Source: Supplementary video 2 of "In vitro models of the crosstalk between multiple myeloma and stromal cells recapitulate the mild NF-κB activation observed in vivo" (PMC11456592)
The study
The authors study NF-κB in multiple myeloma cells and bone marrow stromal cells. They tagged the endogenous p65 subunit of NF-κB with the yellow fluorescent protein Venus (p65-YFP) by CRISPR knock-in in human MM.1S myeloma and HS-5 stromal lines, then filmed single cells at rest and with inflammatory stimuli, in static, flow and 3D cultures.

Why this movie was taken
The caption gives only the video number. The spread, adherent cells suggest p65-YFP HS-5 cells, probably given TNF-α (10 ng/ml); cell type, stimulus and culture format are not confirmed. Single panel, confocal; green is taken to be p65-YFP, with no separate nuclear dye channel visible. The general live-imaging protocol is one image every 6 min for up to 12 h, and in static cultures about 60 min is recorded before TNF-α is added; whether this file follows that is not stated. No clock or scale bar is visible in the two frames seen.

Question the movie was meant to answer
How is p65 distributed between nucleus and cytoplasm in each cell over time, and how much do cells differ?

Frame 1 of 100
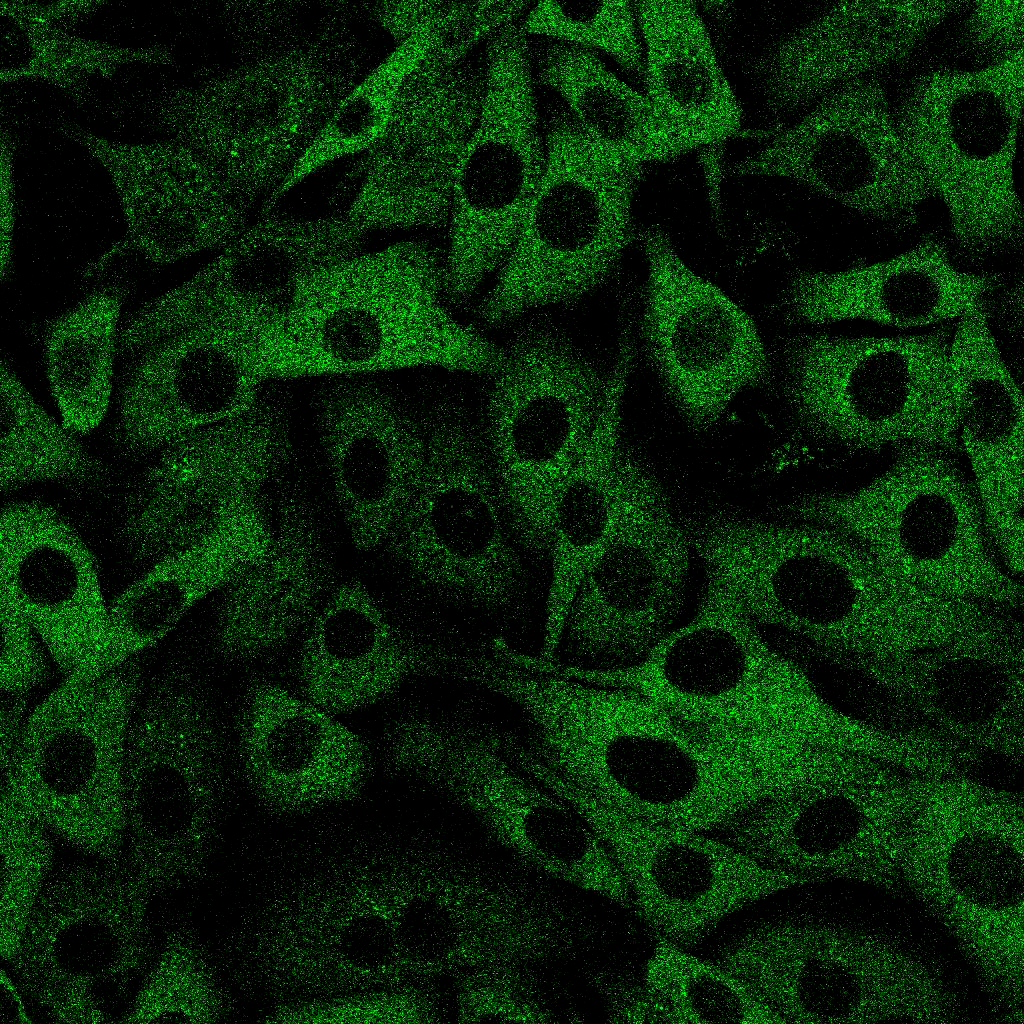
These spread, overlapping adherent cells, probably HS-5 bone marrow stromal cells, are holding NF-κB in its resting state: nearly every nucleus stands out as a dark oval within p65-YFP-filled cytoplasm. In other work, p65, usually paired with p50, is kept there by IκB proteins, chiefly IκBα, which mask its nuclear localisation signal and, with their own export signal, return complexes that stray into the nucleus. TNF-α, the likely stimulus here, activates the IKK kinase; IκBα is phosphorylated and degraded, and freed p65 enters the nucleus within tens of minutes. There it switches on inflammatory and survival genes, and also the IκBα gene, whose new protein pulls p65 back out. The movie can test how strongly and how synchronously individual cells run this loop.

The cells already differ. Cytoplasmic p65 is abundant in some and faint in their neighbours; because Venus is on the endogenous protein, this may reflect real differences in p65 level, though cell thickness and focal plane also contribute in a confocal slice. A few nuclei are less empty than the rest, perhaps from slight basal p65 entry or out-of-focus cytoplasm. The pattern fits unstimulated cells, or ones too recently stimulated to have responded.

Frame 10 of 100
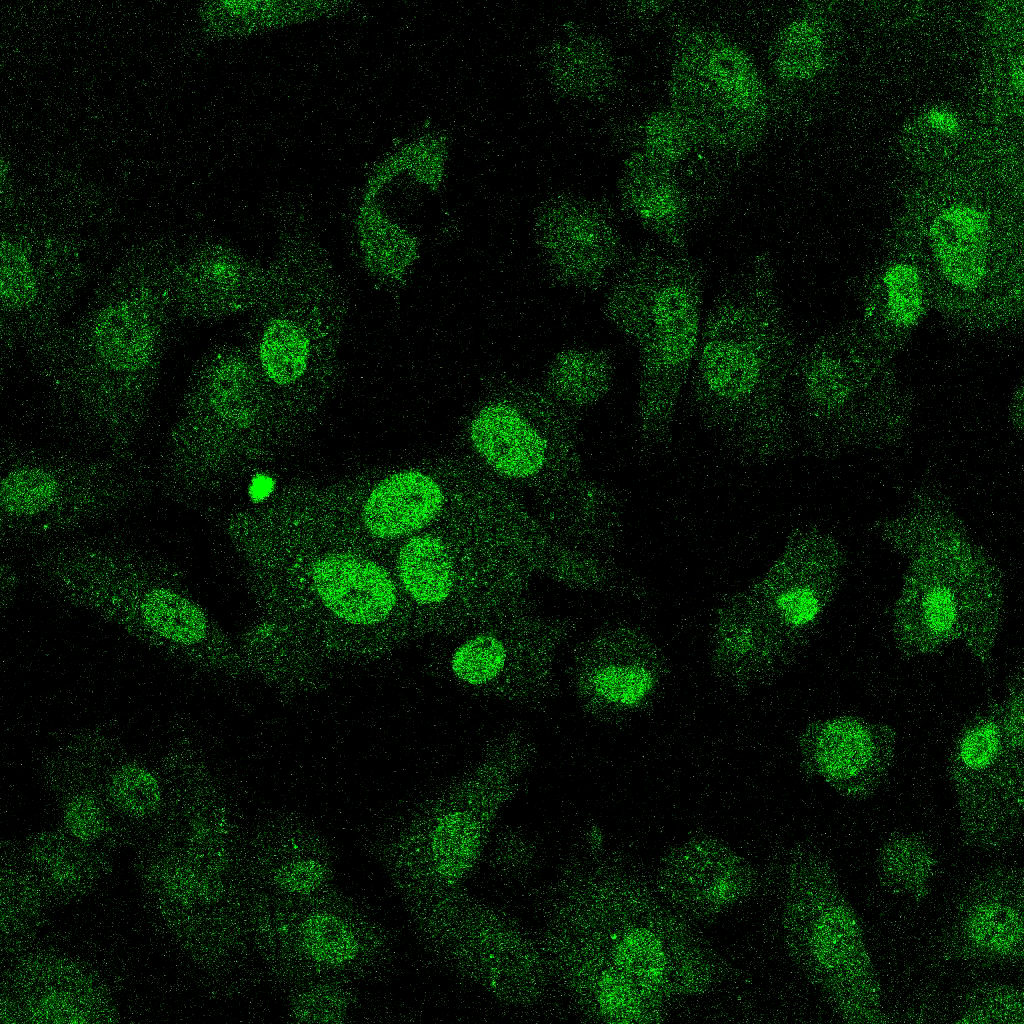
The stromal cells have switched NF-κB on: p65-YFP now fills most nuclei and has thinned in the cytoplasm, so the typical nuclear-to-cytoplasmic brightness ratio has risen from about 0.2 to nearly 4. Frames 5–9 repeat one image in which the nuclei are still empty, which favours an unstimulated baseline. Frame 10 is the next image, so entry falls within a single interval of unstated length. A stimulus, probably TNF-α, would have triggered IκBα loss and fast import; in knock-in mouse fibroblasts given 10 ng/ml, the response peaks at about 30 min (PMC3942427). The field has also shifted, perhaps while the dish was handled, and a pause is likely. A trio of large nuclei resembles large dark nuclei seen earlier, but the match is tentative.

Within the nuclei p65 occupies the nucleoplasm but leaves dark patches, probably nucleoli. The cells also fill much less of the field, about 40% against 65%; contraction or a higher focal plane may explain that, but neither is likely to reverse the nuclear-to-cytoplasmic balance in so many cells. The response is widespread but unequal: some nuclei far outshine their cytoplasm, others barely exceed it, and one crescent-shaped cell borders a dark oval, possibly an unresponsive nucleus.

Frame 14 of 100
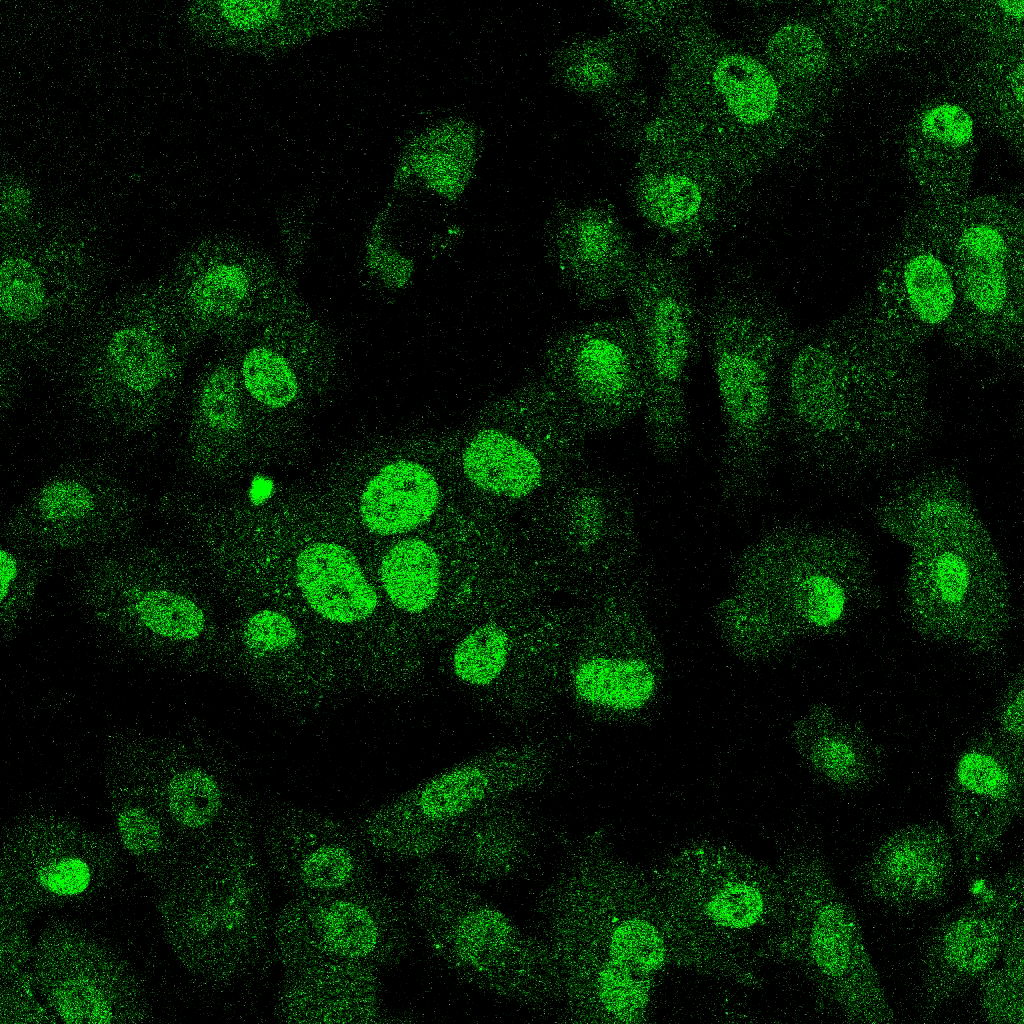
The stromal cells are holding NF-κB in their nuclei, with no general return of p65-YFP to the cytoplasm. Most nuclei look brighter, including the trio of large ones around their darker, probably nucleolar, patches, and several neighbours that barely exceeded their cytoplasm now stand out clearly. The cytoplasm has brightened by a similar fraction, however, so the typical nuclear-to-cytoplasmic ratio has hardly moved from about four. Import may still be outpacing export in the weaker cells, before much new IκBα has accumulated, but a better focal plane or cells flattening into the slice would raise both compartments together, and many nuclear outlines are also sharper.

The cells still differ: some nuclei far outshine their cytoplasm, while others are only slightly brighter, so shared exposure has not equalised them. The crescent-shaped cell has changed into two lobes around a dark space, with p65 brightest in the upper lobe; my suggestion of an unresponsive nucleus now looks doubtful, as the space could be a vacuole or gap. Frame 14 is only the next distinct image after frame 10, so this is a single step of the response.

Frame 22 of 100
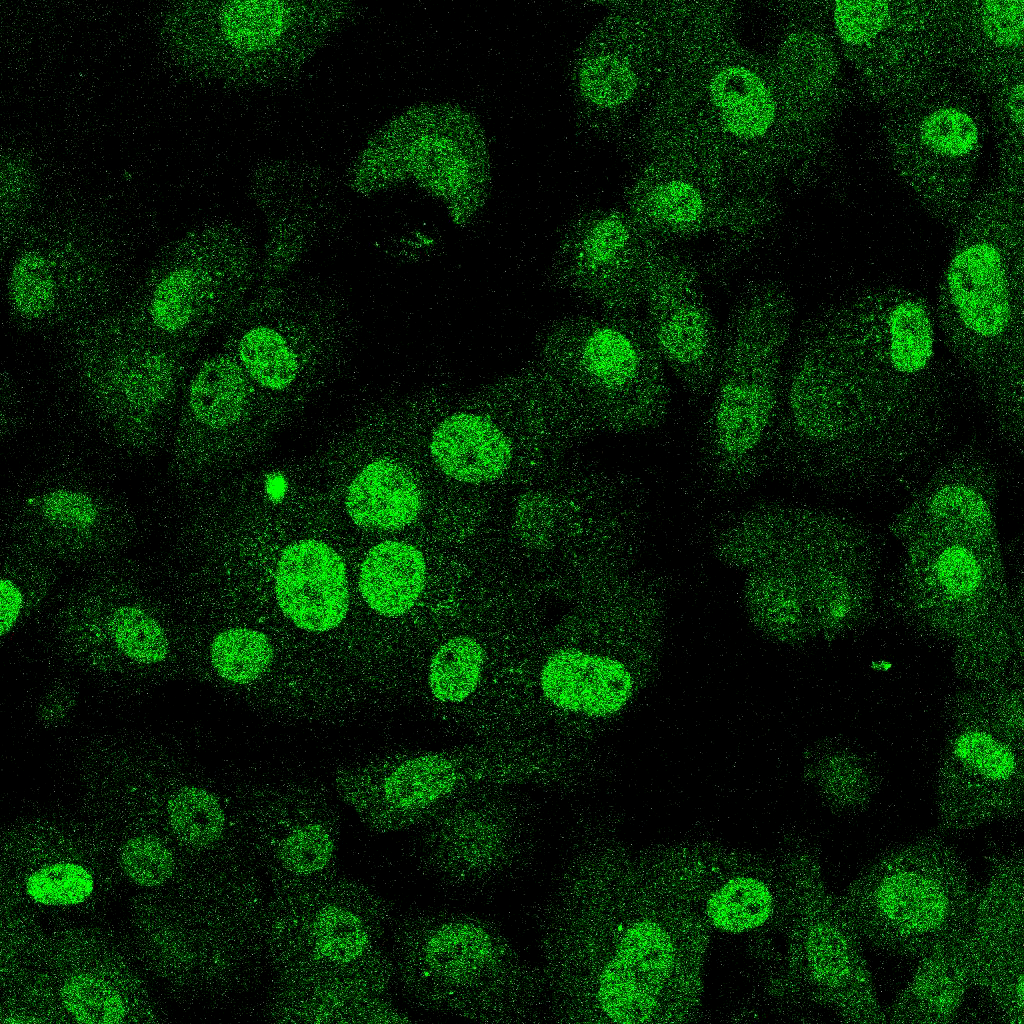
The stromal cells are keeping NF-κB mostly nuclear, with import and export probably near balance: typical nuclei remain about four times as bright as their cytoplasm, and the spread between cells has not visibly widened. The trio of large nuclei stays strongly p65-filled and has not dimmed. Two faintly responding nuclei, in the upper-right group and in the broad cell below it, now nearly match their cytoplasm. That would fit early p65 export by newly made IκBα, which can reach an effective level at different times in different cells, but these nuclei may also be flattening or leaving focus.

The cells are reoccupying the gaps between them: p65-filled cell bodies cover about half the field, up from 44% at frame 14. They may be spreading again after contraction, or the slice may now catch more of their flat cytoplasm. One bright nucleus in an isolated cell shrank to an edge crescent, then to two weak patches, suggesting it left focus or changed shape; a smaller neighbour dimmed throughout.

The crescent-shaped cell has lost its lower lobe, so the dark space is now open and looks like a gap rather than a vacuole or nucleus. Only two new images (frames 18 and 22) separate this note from the last.

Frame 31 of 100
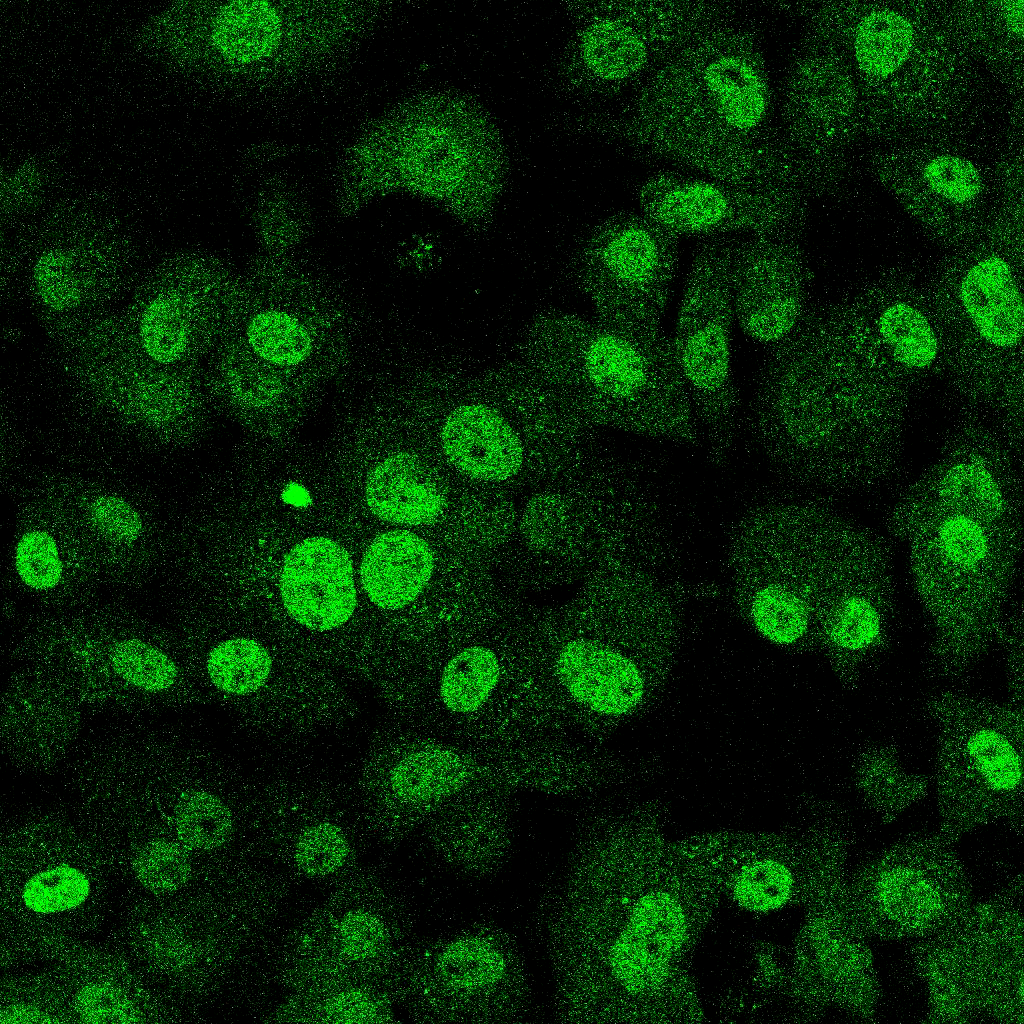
The stromal cells are sustaining the NF-κB response: p65-YFP still far exceeds the cytoplasm in most nuclei, so import continues to match or beat IκBα-driven export, and no shared return to the cytoplasm has begun. The large-nucleus trio stays filled, although its upper member has become uneven, perhaps because it is tilting through the focal plane.

A minority looks closer to balance. The broad cell on the right still has almost equal nuclear and cytoplasmic p65, and one nucleus of a close pair left of the trio has faded while its neighbour stays bright. Export could explain the fading, but the nuclei also came to overlap, so focus is as likely.

The isolated cell's two weak patches are now two p65-filled nuclei at its edge, which confirms that its earlier dimming was not a lasting export. The cell may be binucleate, or two cells may overlap; no rounding for division is visible. Nearby, an elongated cell has withdrawn its long tail and its nucleus has moved, while keeping p65 there modestly enriched.

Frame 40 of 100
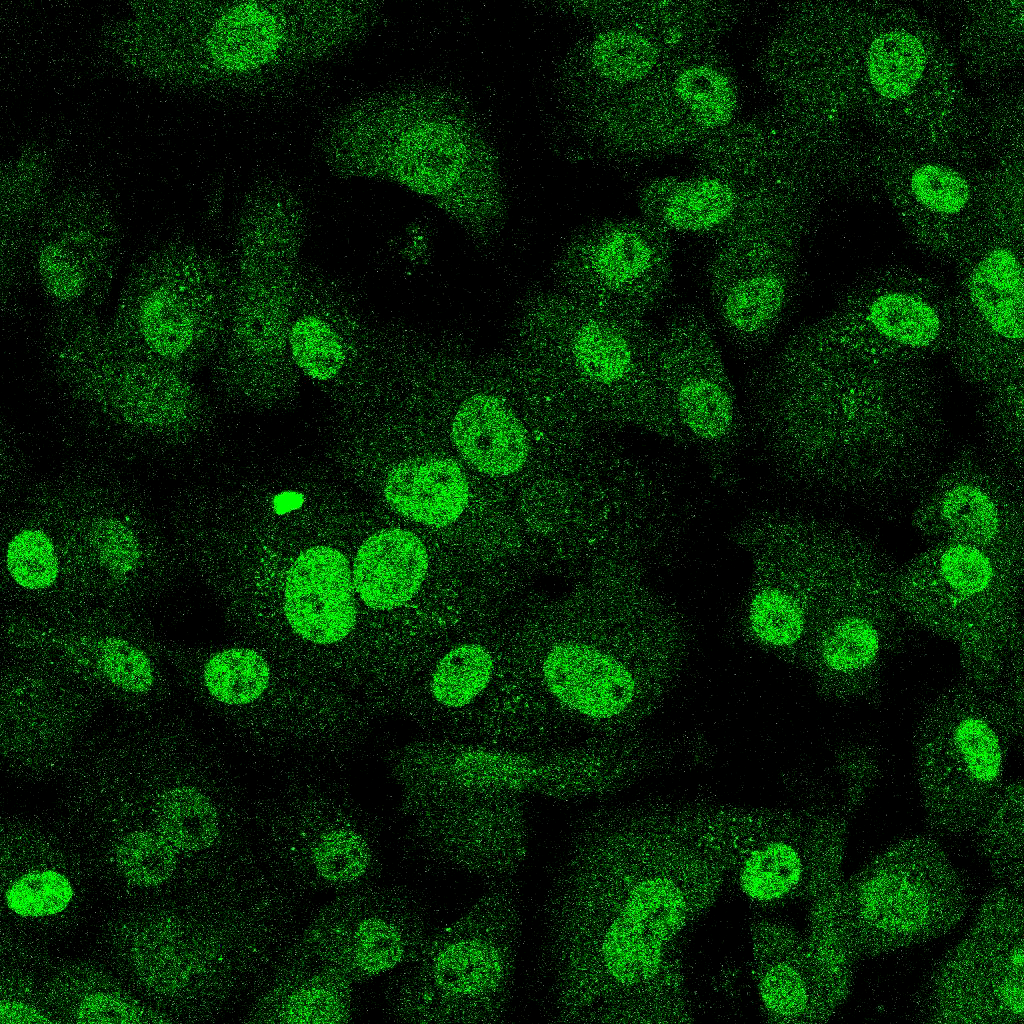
The stromal cells are still holding p65-YFP in most nuclei, and no shared export phase has begun. The likeliest reading is an ongoing stimulus: IKK keeps removing IκBα, including newly made protein, so import keeps offsetting export. The trio's uneven upper nucleus is evenly filled again around dark nucleoli, supporting tilt through focus rather than p65 loss.

The weak responders are harder to read. A small nucleus right of the trio has faded almost into its cytoplasm, and the broad right-hand cell no longer shows a nuclear outline at all, so its nucleus may lie outside the slice rather than being at balance. A pale, elongated cell now lies where the faded nucleus of the close pair was, so whether that nucleus exported its p65 or was hidden cannot be decided.

The cells keep moving and spreading, and now cover nearly 60% of the field. Two overlapping nuclei at the right have separated with p65 inside both, and a cell below the trio has thinned into a strip without a clear nuclear boundary, so its p65 balance cannot be read. Repeated images still mean few real time points.

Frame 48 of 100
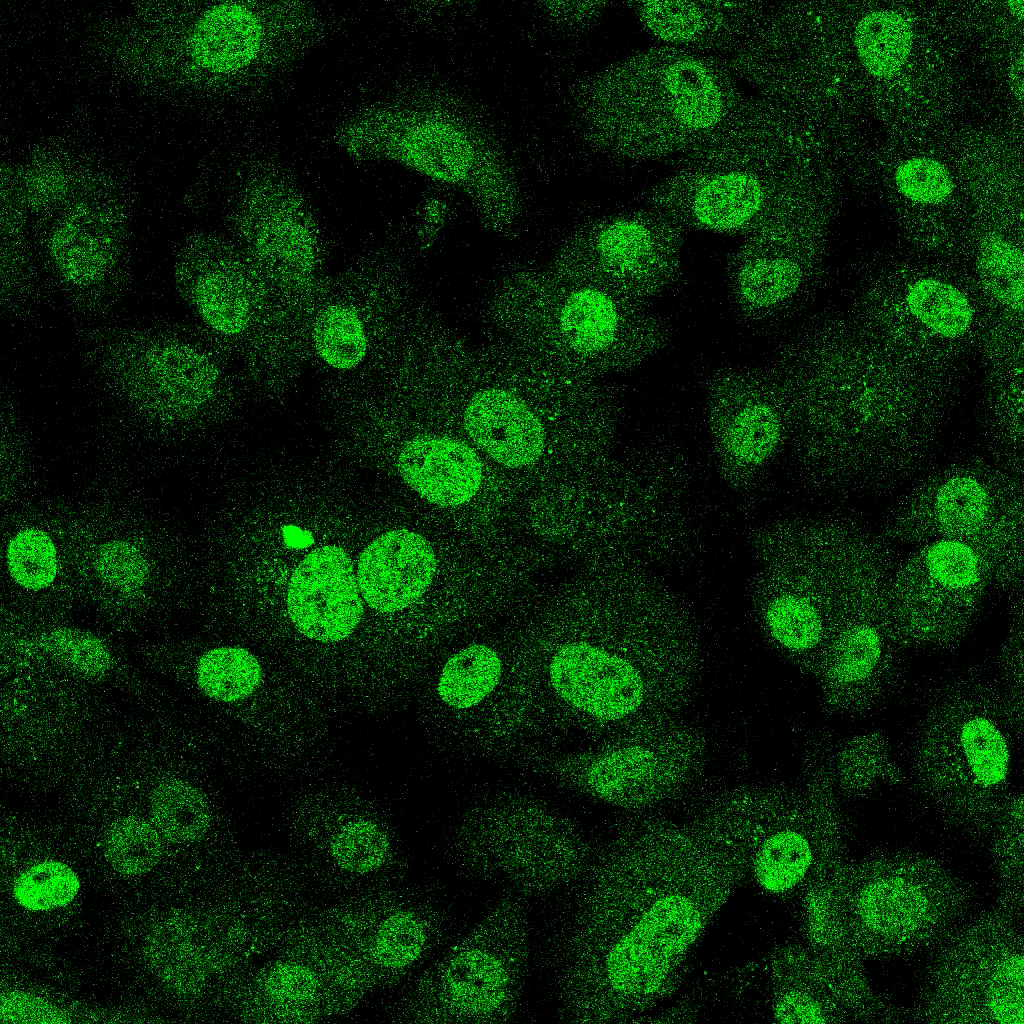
The stromal cells remain on the NF-κB plateau: p65-YFP still clearly exceeds the cytoplasm in most nuclei, and no common export phase has begun. The large nuclei keep their strong p65 filling, which fits continued IKK activity offsetting new IκBα. The trio has rearranged: its lower two members now touch, while the upper one has moved beside the fourth large nucleus, so the trio probably belongs to more than one cell.

Differences between cells are also lasting. Two adjoining nuclei at lower left have been only modestly filled throughout the plateau, and the small faded nucleus right of the trio is still scarcely brighter than its cytoplasm. This persistence suggests different set points, perhaps from differing receptor, IKK or IκBα levels, rather than cells caught briefly out of phase. The broad right-hand cell still shows no nuclear boundary and cannot be scored.

The strip-like cell below the trio has shortened and now shows a modestly p65-enriched nucleus, so its earlier ambiguity came from shape or focus. Above the trio, one nucleus has become brighter and more compact as its neighbour pulled away, leaving a gap; added import is possible, but a change in nuclear shape or focus could do the same.

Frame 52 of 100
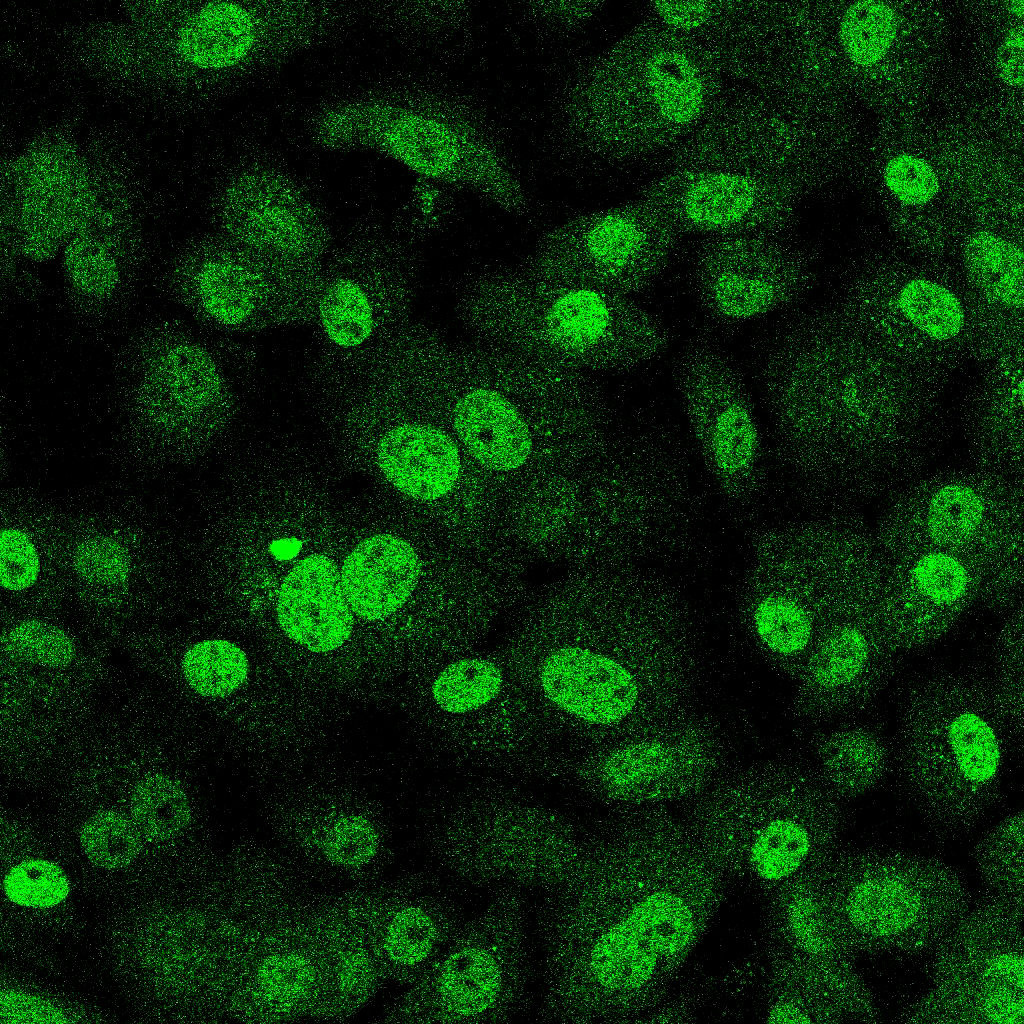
The stromal cells are still holding the NF-κB plateau, with no collective return of p65 to the cytoplasm. The large nuclei keep their p65-YFP, and the two modestly filled nuclei at lower left keep their low levels, so unequal responses persist. The broad right-hand cell shows only a bright central patch and no nuclear outline, so it says nothing about balance.

Most of what changed is cell shape. Right of the trio, a cell has drawn out into a spindle and its nucleus has narrowed with it, yet p65 stays enriched there, so remodelling has not reversed its nuclear retention. In the upper-right group, one nucleus has become indented and dimmer within a more visible cytoplasm. Partial export by IκBα could explain that, but so could tilting out of focus.

At the upper left, a faint cell now shows much more p65-YFP without a distinct nucleus. It has probably thickened or moved into the optical slice; new p65 synthesis is unlikely to explain so local a gain, and its nuclear balance cannot be judged.

